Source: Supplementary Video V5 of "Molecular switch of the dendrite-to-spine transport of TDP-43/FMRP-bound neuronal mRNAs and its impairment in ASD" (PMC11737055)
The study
The authors use biochemistry, fixed-cell imaging and live imaging of cultured mouse hippocampal neurons to study how mRNAs bound to the RNA-binding proteins TDP-43 and FMRP travel in dendrites and spines when group 1 metabotropic glutamate receptors are activated.

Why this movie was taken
It follows granules in a living dendrite of a neuron 14 days in culture. Red is RFP-TDP-43, green is GFP-FMRP, and white is endogenous Rac1 mRNA detected with a Cy5 beacon; red and green together look yellow to orange. White outlines mark the dendrite and spine boundaries, which the paper draws from DIC images. Treatment is not labelled: by file order and colours it is most likely brief DHPG (receptor agonist) with okadaic acid (PP2A phosphatase inhibitor), but DHPG alone or mock cannot be excluded. One panel, spinning-disc confocal. Scale bar 3 µm; the printed clock runs from 0:00 to 2:30, apparently min:s.

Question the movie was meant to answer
Under this treatment, do the granules move, do their colours stay together or separate, and where are they relative to the spines?

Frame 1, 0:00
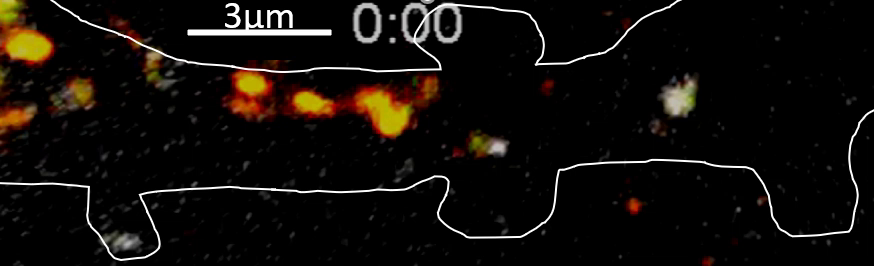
This is a stretch of hippocampal dendrite with several spines, the small protrusions that house excitatory synapses. In neurons, RNA-binding proteins such as TDP-43 and FMRP pack mRNAs into granules, which microtubule motors carry along dendrites and which generally keep their cargo translationally quiet. Rac1 encodes a GTPase that remodels spine actin, so making it locally could reshape a synapse. Group 1 mGluR activation has been reported to act through PP2A to dephosphorylate FMRP and relieve repression, although which sites respond is disputed (PMC5116651); if okadaic acid is present, PP2A's part should be blocked. The experiment asks whether the two proteins and the mRNA then travel together, part, or reach spines.

At the start, TDP-43 and FMRP largely share granules. The biggest lie in the shaft, and one near the base of the upper spine looks like two or more granules touching or fused. TDP-43 extends beyond the FMRP overlap at their rims, perhaps a TDP-43-rich periphery, though unequal brightness could produce this. Rac1 mRNA is clearest elsewhere: in a shaft granule with some FMRP signal, beside a small mixed granule near the lower middle spine, and in one spine head with little visible protein. The brightest granules show no obvious Rac1, but their intense protein signal could mask it. One frame cannot show whether anything is moving.

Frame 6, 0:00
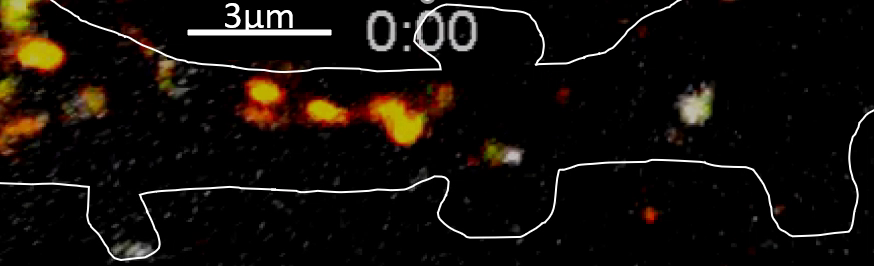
The granules have not been transported over this interval. TDP-43, FMRP and Rac1 mRNA signals all shift together by roughly 0.3 µm, in the same direction and along with the printed clock, while the drawn dendrite and spine outlines stay still. Motors moving individual granules could not produce that, so this is a displacement of the whole image, and the clock has not advanced.

Within the shifted pattern, each granule keeps its neighbours and composition: the large TDP-43/FMRP granules stay joined near the upper spine, and the Rac1 mRNA spot still sits beside its small mixed granule. Because this is probably the same acquired time point, it does not show that the complexes are stable.

The shift does limit how precisely granules can be placed. The Rac1 signal assigned to a spine head now lies against the outline, so spine entry should be judged only from movement relative to neighbouring granules.

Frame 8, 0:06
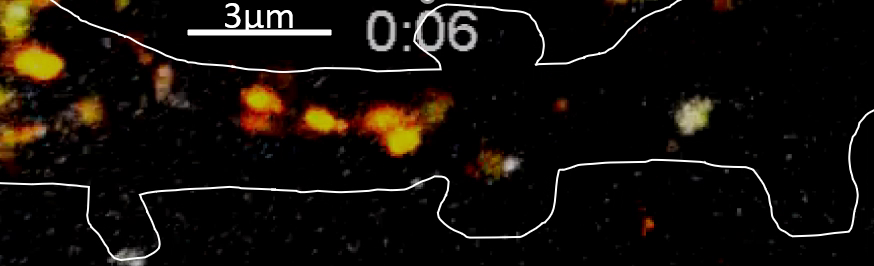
The granules mostly jiggle in place over these six seconds, with no directed run. TDP-43, FMRP and Rac1 signals shift together by about 0.2 µm, as does the TDP-43 spot outside the outlined dendrite, so most of the displacement is drift rather than motor transport.

The exception is the large TDP-43/FMRP complex near the upper spine. Its lower body moves roughly 0.1 µm farther than its upper one, and the continuous mass becomes two lobes joined by a dimmer, TDP-43-richer neck. This favours touching granules over one fused body, although a small tilt or focus change could also expose the gap. Both lobes keep TDP-43 and FMRP, so the proteins are not parting.

The Rac1 mRNA still sits beside its mixed granule at the lower middle spine, outside the head, suggesting a tether or shared confinement. The Rac1-rich shaft granule looks more evenly mixed with protein signal, but one frame cannot establish recruitment.

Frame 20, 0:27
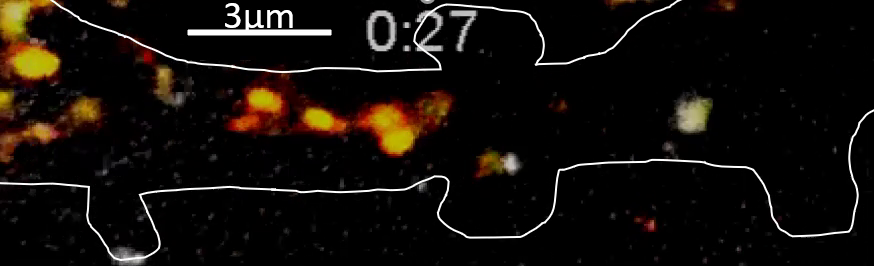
Over these 21 seconds the granules behave as confined bodies that change shape locally; none makes a directed run or enters a spine. The large TDP-43/FMRP granules keep their order along the shaft and their shared composition. In the group left of the upper-spine complex, a TDP-43-rich lower lobe extends about 0.2–0.3 µm along the dendrite, late in the interval, while the brighter body stays put. Further left, an elongated granule gathers into a bead with a small TDP-43-rich tip, present by 0:24 and still there at 0:27. Both could reflect pliable condensates or clusters being tugged, or slight focal change.

The neck in the upper-spine complex fills in partly and fluctuates, but the two lobes stay resolvable throughout. A pair of adhering granules that press together and ease apart fits this better than one body that briefly pinched.

Rac1 mRNA stays beside its mixed granule at the lower middle spine. Their centres remain about 0.4–0.5 µm apart, so the two are probably held by a common tether or confined together, and the changing look of the gap owes more to brightness than to movement. In the Rac1-rich shaft granule, FMRP remains mainly at one edge, so the earlier impression of more even mixing does not hold.

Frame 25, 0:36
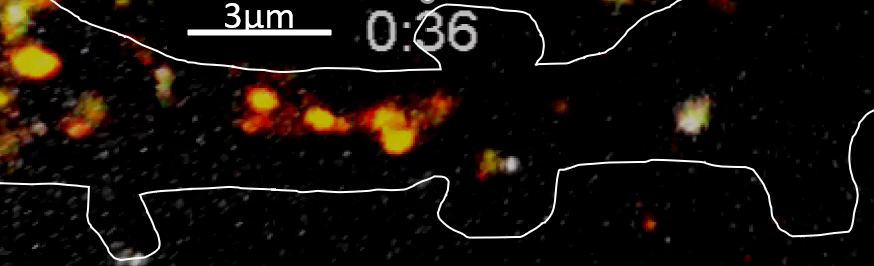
One small granule now makes a short, one-way move along the shaft. The bead with the TDP-43-rich tip, in the crowded stretch left of the lower-left spine, shifts about 0.7 µm toward a mixed TDP-43/FMRP granule. More than half of this comes by 0:30, then it slows, and by 0:36 the two are touching. The large granule nearby hardly moves, so this is not drift. The average, below 0.1 µm/s, is slow for an uninterrupted motor run; a brief pull followed by tethering is plausible, as is caged diffusion. The moving part is TDP-43-rich, while a faint, possibly Rac1-containing spot remains behind, so the bead may have split, or its tip brightened as its body dimmed. Contact is not yet fusion, since both keep distinct compositions.

Elsewhere the granules keep their places, Rac1 mRNA stays beside its mixed granule, and none enters a spine. TDP-43 and FMRP edges look more separate at 0:36, but similar fringes on several granules suggest channel offset rather than parting.

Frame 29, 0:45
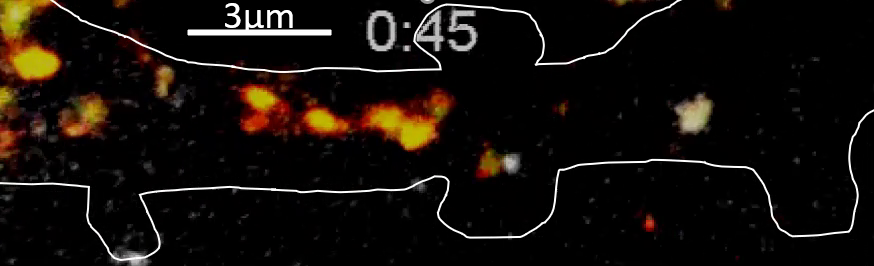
The lower lobe of the TDP-43/FMRP complex near the upper spine now moves along the shaft while its partner stays almost put. It travels about 0.4 µm toward the stretch between the two facing spines, slowly at first and covering roughly half that distance in the last three seconds. Distant granules barely shift, so this is not drift. TDP-43 and FMRP move together in that lobe, with no sign of parting.

As it moves, the lobes swing toward the dendrite's axis and their centres draw apart, but a bright bridge still joins them. This strengthens the case for two adhering bodies over one rigid granule. A motor pulling against a tether is a reasonable guess, though the average of about 0.05 µm/s also fits cytoskeletal drag or confined diffusion.

The fainter neighbouring granule becomes more compact, and its TDP-43-rich and FMRP-richer parts look distinct at 0:45, too briefly to establish separation. Rac1 mRNA remains beside its mixed granule, and nothing enters a spine.

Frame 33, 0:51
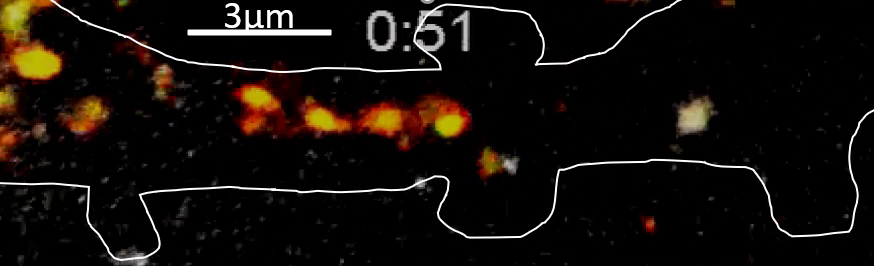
The lower lobe of the TDP-43/FMRP complex now pulls free of its partner and speeds up, the clearest directed movement so far. It travels about 0.7 µm along the shaft, roughly 0.3 µm by 0:48 and nearly 0.5 µm more by 0:51, while the partner lobe and distant granules stay put. Acceleration as the bright bridge gives way to a faint, TDP-43-richer trail fits a motor pull overcoming a tether, though at about 0.1–0.15 µm/s, release from a cage remains possible. The separation strongly favours two adhering bodies.

TDP-43 and FMRP leave together. TDP-43 fringes the leading side and FMRP the trailing side, as expected if the granule moved between channel exposures, so this is not evidence of parting. The fainter neighbour now spreads over the lobe's flank; contact, not proven fusion.

The lobe reaches the shaft at the edge of the facing spines but enters neither. Rac1 mRNA stays beside its mixed granule, though dimmer.

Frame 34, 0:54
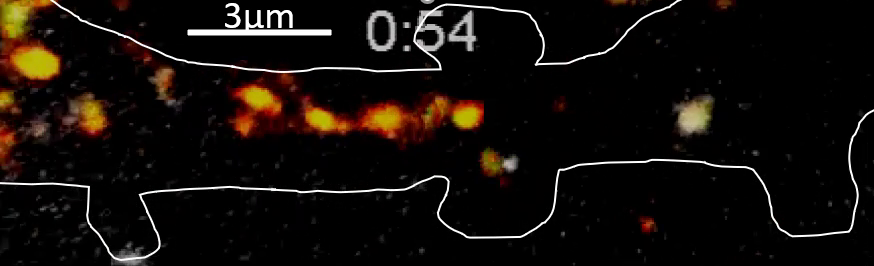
The freed TDP-43/FMRP lobe keeps going the same way along the shaft, covering about 0.4 µm in three seconds (roughly 0.13 µm/s). Its former partner and the other large granules barely move. Persistence after release favours motor transport or cytoskeletal pulling over simple recoil, although the speed is slow for an unimpeded motor run: single mRNPs in hippocampal neurons run at about 1 µm/s (PMC5783941).

The fainter neighbour, which had spread over the lobe's flank, is now left behind as a narrow streak with only a dim TDP-43-rich link. Their contact was therefore not complete fusion, and the lobe may be shedding adhesions as it moves. TDP-43 and FMRP still travel together, with TDP-43 slightly ahead, as channel delay would predict; the fringe's straight edge is an image artefact.

The lobe now lies in the shaft between the facing spines, about 1 µm from the upper spine's base. It has veered slightly that way but entered neither. The Rac1 mRNA spot stays beside its mixed granule and remains dim.

Near the lower-left spine, the TDP-43-rich bead creeps about 0.2 µm farther and presses into the mixed granule, so the two now look like one body. Overlap, brief adhesion or fusion could all look this way.

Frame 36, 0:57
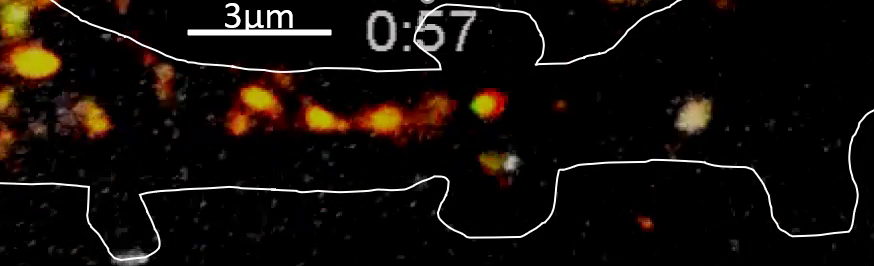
The freed TDP-43/FMRP lobe makes a third consecutive step in the same general direction and now turns more clearly toward the upper spine. It covers about 0.5 µm in three seconds (roughly 0.16 µm/s), while its former partner stays put. The dim link to the streaked neighbour is gone, leaving a dark gap. Continued movement after complete detachment, without slowing, makes elastic recoil less likely and favours a motor or cytoskeletal pull, though diffusion in a less crowded stretch is not excluded.

FMRP now clearly trails and TDP-43 leads, but the overlap remains large. Their centres are about 0.15 µm apart along the path, and stationary granules lack this offset, as expected if the channels were exposed about a second apart; this is not yet evidence of parting.

The lobe sits below the upper spine's opening, still in the shaft, with no obvious Rac1 mRNA. Near the lower middle spine, the mixed granule stretches toward the Rac1 spot, which itself holds its place. Near the lower-left spine, the merged bead and mixed granule tilt and lengthen along the shaft.

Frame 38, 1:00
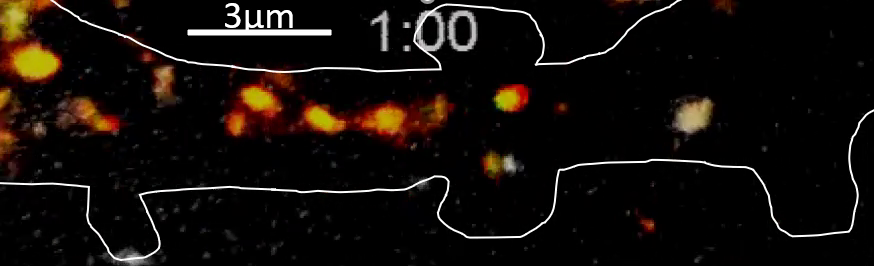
The freed TDP-43/FMRP lobe keeps moving at a steady pace, covering another 0.5 µm or so (about 0.16 µm/s) while its former partner, the streaked neighbour and the small spot ahead stay in place. This steady, one-way run makes slow motor transport or cytoskeletal pulling more likely, with caged diffusion now less so. The lobe's path is mostly along the shaft: it has passed the middle of the upper spine's opening, still inside the dendrite, so the earlier turn toward that spine looks weaker than I suggested.

TDP-43 still leads, but its offset from FMRP has not grown, as a fixed delay between exposures would predict; real parting should widen the gap.

Near the lower-left spine, a bead emerges on the far side of the mixed granule it had pressed into, TDP-43 leading, while the mixed granule keeps its place behind a thin neck. This is probably the same bead that approached at 0:30, passing along its neighbour rather than fusing with it, though an exchange of material during contact cannot be excluded. At the lower middle spine, the mixed granule compacts close beside the stationary Rac1 mRNA.

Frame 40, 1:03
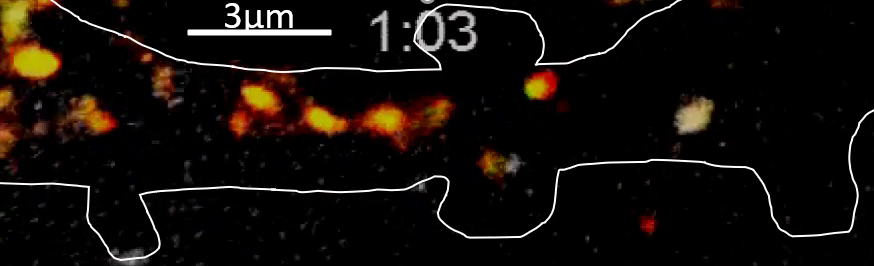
The freed TDP-43/FMRP lobe continues its run and speeds up, covering about 0.7 µm in three seconds (roughly 0.2 µm/s). Its former partner and the Rac1-rich shaft granule hold their places. A fifth or so one-way step, now faster, further favours active transport, probably by a motor on a microtubule with less drag. The path bends toward the dendrite wall, yet the lobe has crossed most of the upper spine's opening and lies just below its far corner, still in the shaft. So far it is passing the spine, not entering.

TDP-43's leading edge swings round with the turn and its offset from FMRP stays near 0.15 µm, supporting an exposure delay over parting.

The small spot ahead dims without moving, perhaps from focus. Near the lower-left spine, the emerging bead plumps up and pauses, still touching the mixed granule it is passing. Rac1 mRNA dims but remains beside its own mixed granule.

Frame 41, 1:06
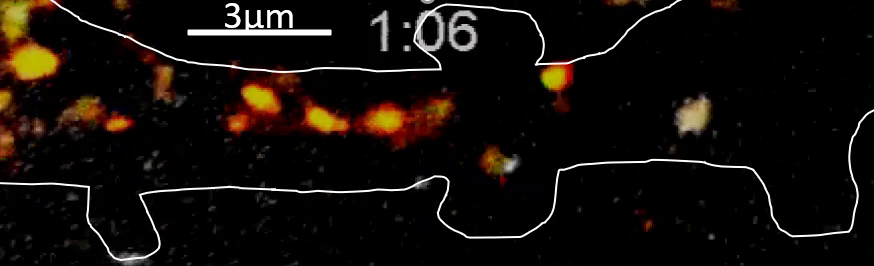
The freed TDP-43/FMRP lobe slows but keeps moving the same way, covering about 0.4 µm in three seconds (roughly 0.13 µm/s) while its former partner hardly moves. It now lies against the dendrite wall just beyond the upper spine's far corner, so on this pass it has gone by the spine without entering. Drag near the wall, or fewer engaged motors, could explain the slowing. TDP-43 and FMRP still overlap strongly; their offset shrinks to about 0.1 µm, as an exposure delay predicts for a slower granule and opposite to real parting.

The small spot ahead stays put as the lobe passes, but a faint TDP-43-rich strand now reaches toward it, perhaps brief contact or chance overlap.

Near the lower-left spine, the TDP-43/FMRP bead advances about 0.3 µm and breaks clear of the mixed granule. It met that granule from one side at 0:36 and leaves from the other, so it has probably moved past a stationary neighbour, about 1.6 µm from where it set out. That makes it a second, much slower traveller in the same direction along the shaft, and shows that contact between granules need not end in lasting fusion. Rac1 mRNA brightens beside its mixed granule.

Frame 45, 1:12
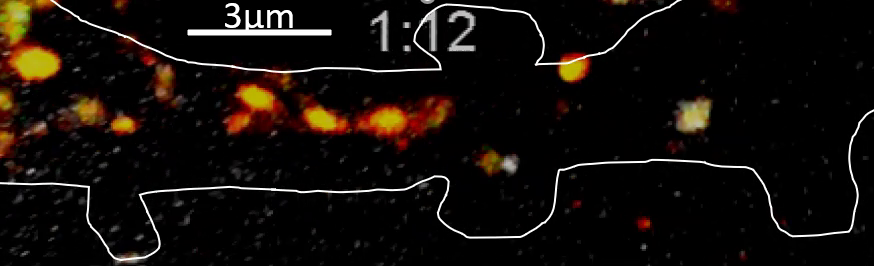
The freed TDP-43/FMRP lobe is now creeping along the dendrite wall past the upper spine. It covers about 0.4 µm in six seconds (0.06–0.08 µm/s), roughly a third of its peak pace, while its former partner and the Rac1-rich shaft granule stay put. Still moving one way but slowed, it fits a motor working against drag from the cortical actin or membrane, though hindered diffusion at this speed is harder to exclude.

It now straddles the drawn outline, with TDP-43 just outside. The outline is hand-placed and static, so this is not exit or spine entry. The TDP-43 fringe shrinks at 1:09, then thickens on the wall side as FMRP stays with it, so there is no lasting separation.

The TDP-43 strand below the lobe is gone by 1:09 and the small spot stays behind, so any contact was brief. Left of the former partner, a TDP-43-rich lobe spreads back against its brighter neighbour. Rac1 mRNA again stands slightly apart from its mixed granule, within its usual fluctuation.

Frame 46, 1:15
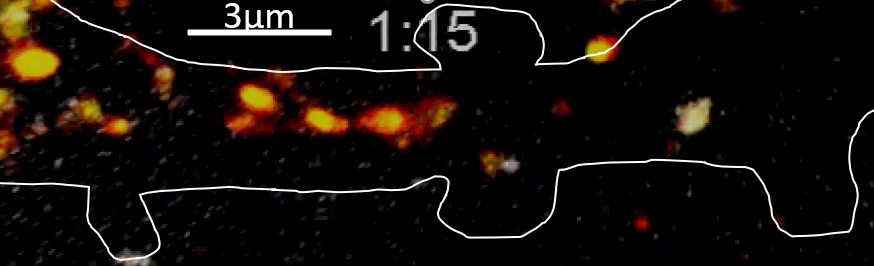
The freed TDP-43/FMRP lobe resumes fast movement, covering about 0.7 µm in three seconds (roughly 0.22 µm/s), at least matching its earlier peak, while its former partner stays put. Regaining speed in the same general direction makes the preceding creep look like a temporary snag and weakens hindered diffusion as the explanation. A motor freeing itself from local drag is more likely, although the track itself is not visible. The lobe angles outward, roughly following the wall where the dendrite widens beyond the upper spine. More of it now lies outside the outline, which probably reflects imprecise outlining or drift rather than exit.

TDP-43's lead over FMRP widens from about 0.05 to 0.1 µm as the lobe accelerates, having shrunk when it slowed. That relationship to speed again favours exposure delay over parting from FMRP.

The small TDP-43-rich spot stays behind, so it is not being carried along. Rac1 mRNA remains beside its mixed granule, and the moving lobe shows no obvious Rac1. No granule enters a spine.

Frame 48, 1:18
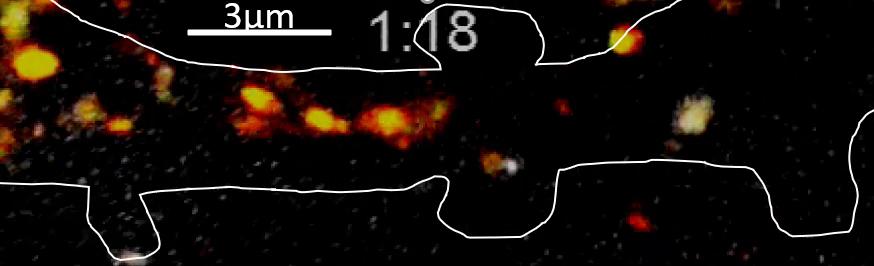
The freed TDP-43/FMRP lobe keeps running after its snag, advancing about 0.5 µm in three seconds (roughly 0.18 µm/s) while its former partner and the small spot it passed stay put. A second consecutive fast step makes the burst less likely to be a single release and strengthens the case for active transport. Its path climbs with the outline where the dendrite widens, so it may be following a microtubule near the membrane, though no track is visible. It is now nearly 2 µm beyond the upper spine and still moving away.

TDP-43 still leads FMRP by about 0.1 µm without the gap growing, as exposure delay predicts at this speed; a fixed TDP-43-rich cap is harder to exclude.

Left of the former partner, the TDP-43-rich lobe that had swung out from its bright neighbour draws back about 0.2 µm toward it, so that excursion was reversible, as if held by an elastic tether or pulled by opposing forces. The Rac1-rich shaft granule rounds up without travelling, Rac1 mRNA stays beside its mixed granule near the lower middle spine, and no granule enters a spine.

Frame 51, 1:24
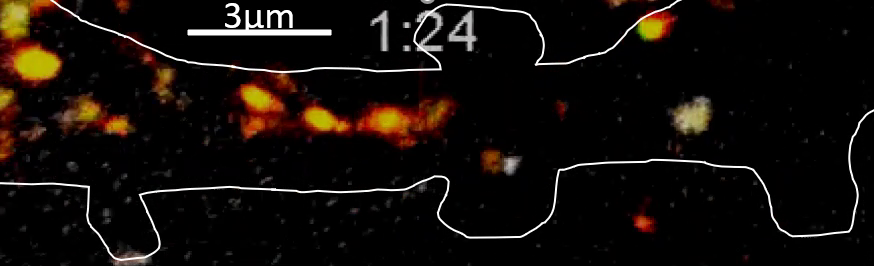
The freed TDP-43/FMRP lobe pauses briefly and then runs on. It advances about 0.2 µm by 1:21 and 0.4 µm or more by 1:24 (roughly 0.07, then 0.14 µm/s), while its former partner and the large granules stay put. Slowing and recovering without reversing, now for a second time, suits a motor meeting intermittent drag or briefly losing grip better than free diffusion.

The lobe climbs less steeply than the dendrite wall and now lies back inside the outline, about 2.4 µm beyond the upper spine. This confirms it had not left the dendrite and weakens my suggestion that it follows the membrane.

TDP-43's leading fringe narrows during the slow step and widens again as FMRP trails during the fast one. That reversible change fits exposure delay better than a fixed TDP-43 cap or parting.

The Rac1-rich granule only changes shape, and Rac1 mRNA still touches its mixed granule near the lower middle spine. Nothing enters a spine.

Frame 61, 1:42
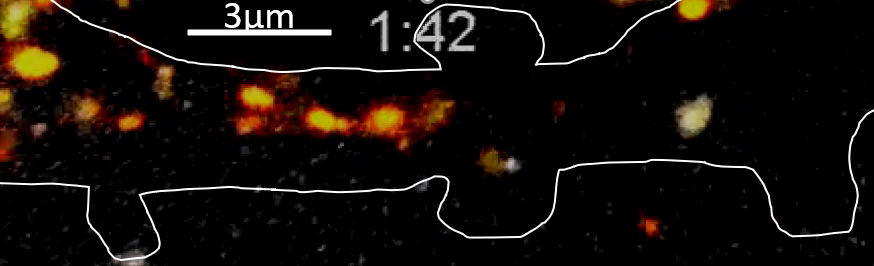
The freed TDP-43/FMRP lobe runs for a few more seconds and then nearly stalls. It covers about 0.45 µm by 1:27 (roughly 0.15 µm/s) and 0.2 µm more by 1:30. It then slips back about 0.1 µm and makes small forward steps with little net progress by 1:42, while the Rac1-rich shaft granule and the former partner stay put. This small reversal is the first since release; it could be a motor losing grip, opposing motors or a tether. The granule is now cut by the edge of the field, so its late steps are uncertain.

As it stalls, the TDP-43-leading, FMRP-trailing offset collapses into near-complete overlap. That is strong support for exposure delay: the proteins have travelled together throughout the run.

Near the lower-left spine, a TDP-43/FMRP bead creeps about 0.25 µm along the shaft, away from its dimmer neighbour. Rac1 mRNA stays beside its mixed granule near the lower middle spine, though smaller and dimmer. No granule enters a spine.

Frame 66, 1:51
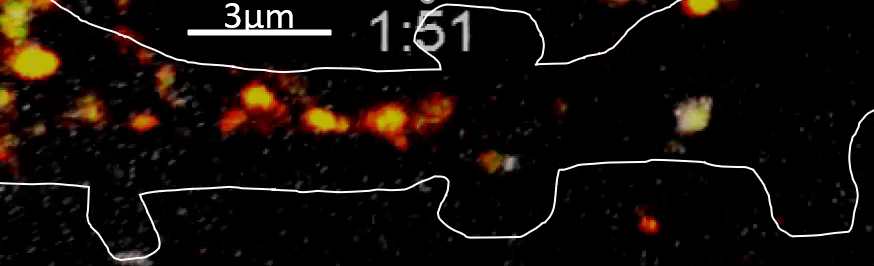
With the long-range lobe stalled, slower movement near the lower-left spine becomes the main event. The TDP-43/FMRP bead that had worked its way past the mixed granule holds still until 1:45, then moves about 0.3 µm farther along the shaft by 1:51 (roughly 0.05 µm/s). It is now about 2.1 µm from where it set out at 0:27, so its pauses and short advances add up to slow one-way transport. Over the same time, the TDP-43-rich lower lobe of the next cluster draws out 0.3–0.4 µm the opposite way, mostly by 1:48, becoming an oblique strand while its bright partner barely moves. It swung out this way once before and returned. Opposite motion excludes drift; opposing motors or local cytoskeletal tugging on loosely held granules are plausible.

Against the upper wall, a mixed granule becomes patchier, and a small Rac1 mRNA spot just below it comes to lie at its tail with some TDP-43 signal. This could be association, but rising speckle in the Rac1 channel makes recruitment uncertain.

The freed lobe creeps only about 0.1 µm at the field edge. Rac1 mRNA stays beside its mixed granule near the lower middle spine, and nothing enters a spine.

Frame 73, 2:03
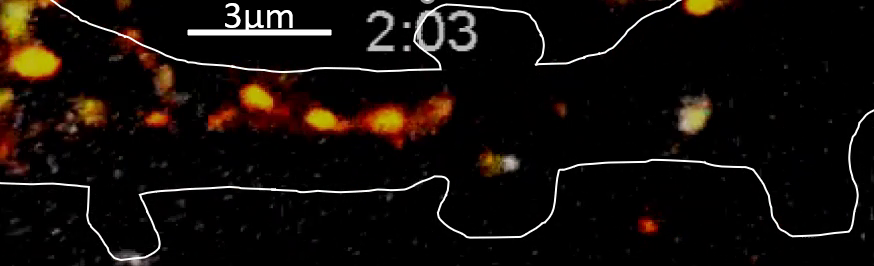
Two granules near the lower-left spine now creep toward each other while their neighbours hold their places. The TDP-43-rich lobe of the cluster left of the former partner moves about 0.3 µm over the 12 seconds and pulls away from its bright TDP-43/FMRP partner, leaving a dim gap. The TDP-43/FMRP bead waits until after 1:54, then advances about 0.3 µm, mostly in the last three seconds. They are still more than 1 µm apart. This second shedding of a lobe suggests such clusters are adhering bodies that can be tugged apart, probably by cytoskeletal pulling or opposing motors. The lobe keeps some FMRP signal and looks less TDP-43-dominated, but it has also dimmed, so exchange cannot be inferred.

Against the upper wall, the small Rac1 mRNA spot reappears on different sides of the granule's tail, weakening the case for stable association. Near the lower middle spine, Rac1 brightens and stays beside its mixed granule. The freed lobe remains stalled, and no granule enters a spine.

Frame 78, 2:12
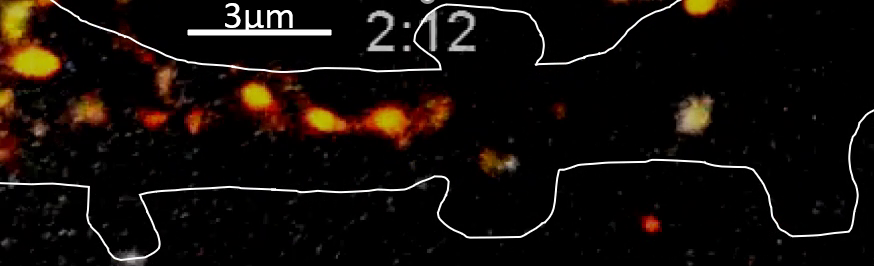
The TDP-43-rich lobe that broke away from its bright TDP-43/FMRP partner keeps travelling along the shaft toward the bead near the lower-left spine. It covers about 0.5 µm in nine seconds (roughly 0.06 µm/s), about half of it by 2:06, while the partner stays put and the gap behind it widens. Moving on without an attachment makes elastic recoil less likely and favours slow transport or cytoskeletal pulling, although confined diffusion could also cover this distance. The lobe gathers from an oblique strand into a compact granule, as a pliable body might once released.

The bead does not continue its own approach: it holds until 2:09, then stretches slightly away from the lobe. They remain separate. A weak FMRP-richer patch appears behind TDP-43 in the lobe at 2:09 but does not persist, so it does not show parting.

Rac1 speckles beside the lobe change sides and are not convincing cargo. Near the lower middle spine, Rac1 mRNA dims but still touches its mixed granule. The long-range lobe remains stalled, and no granule enters a spine.

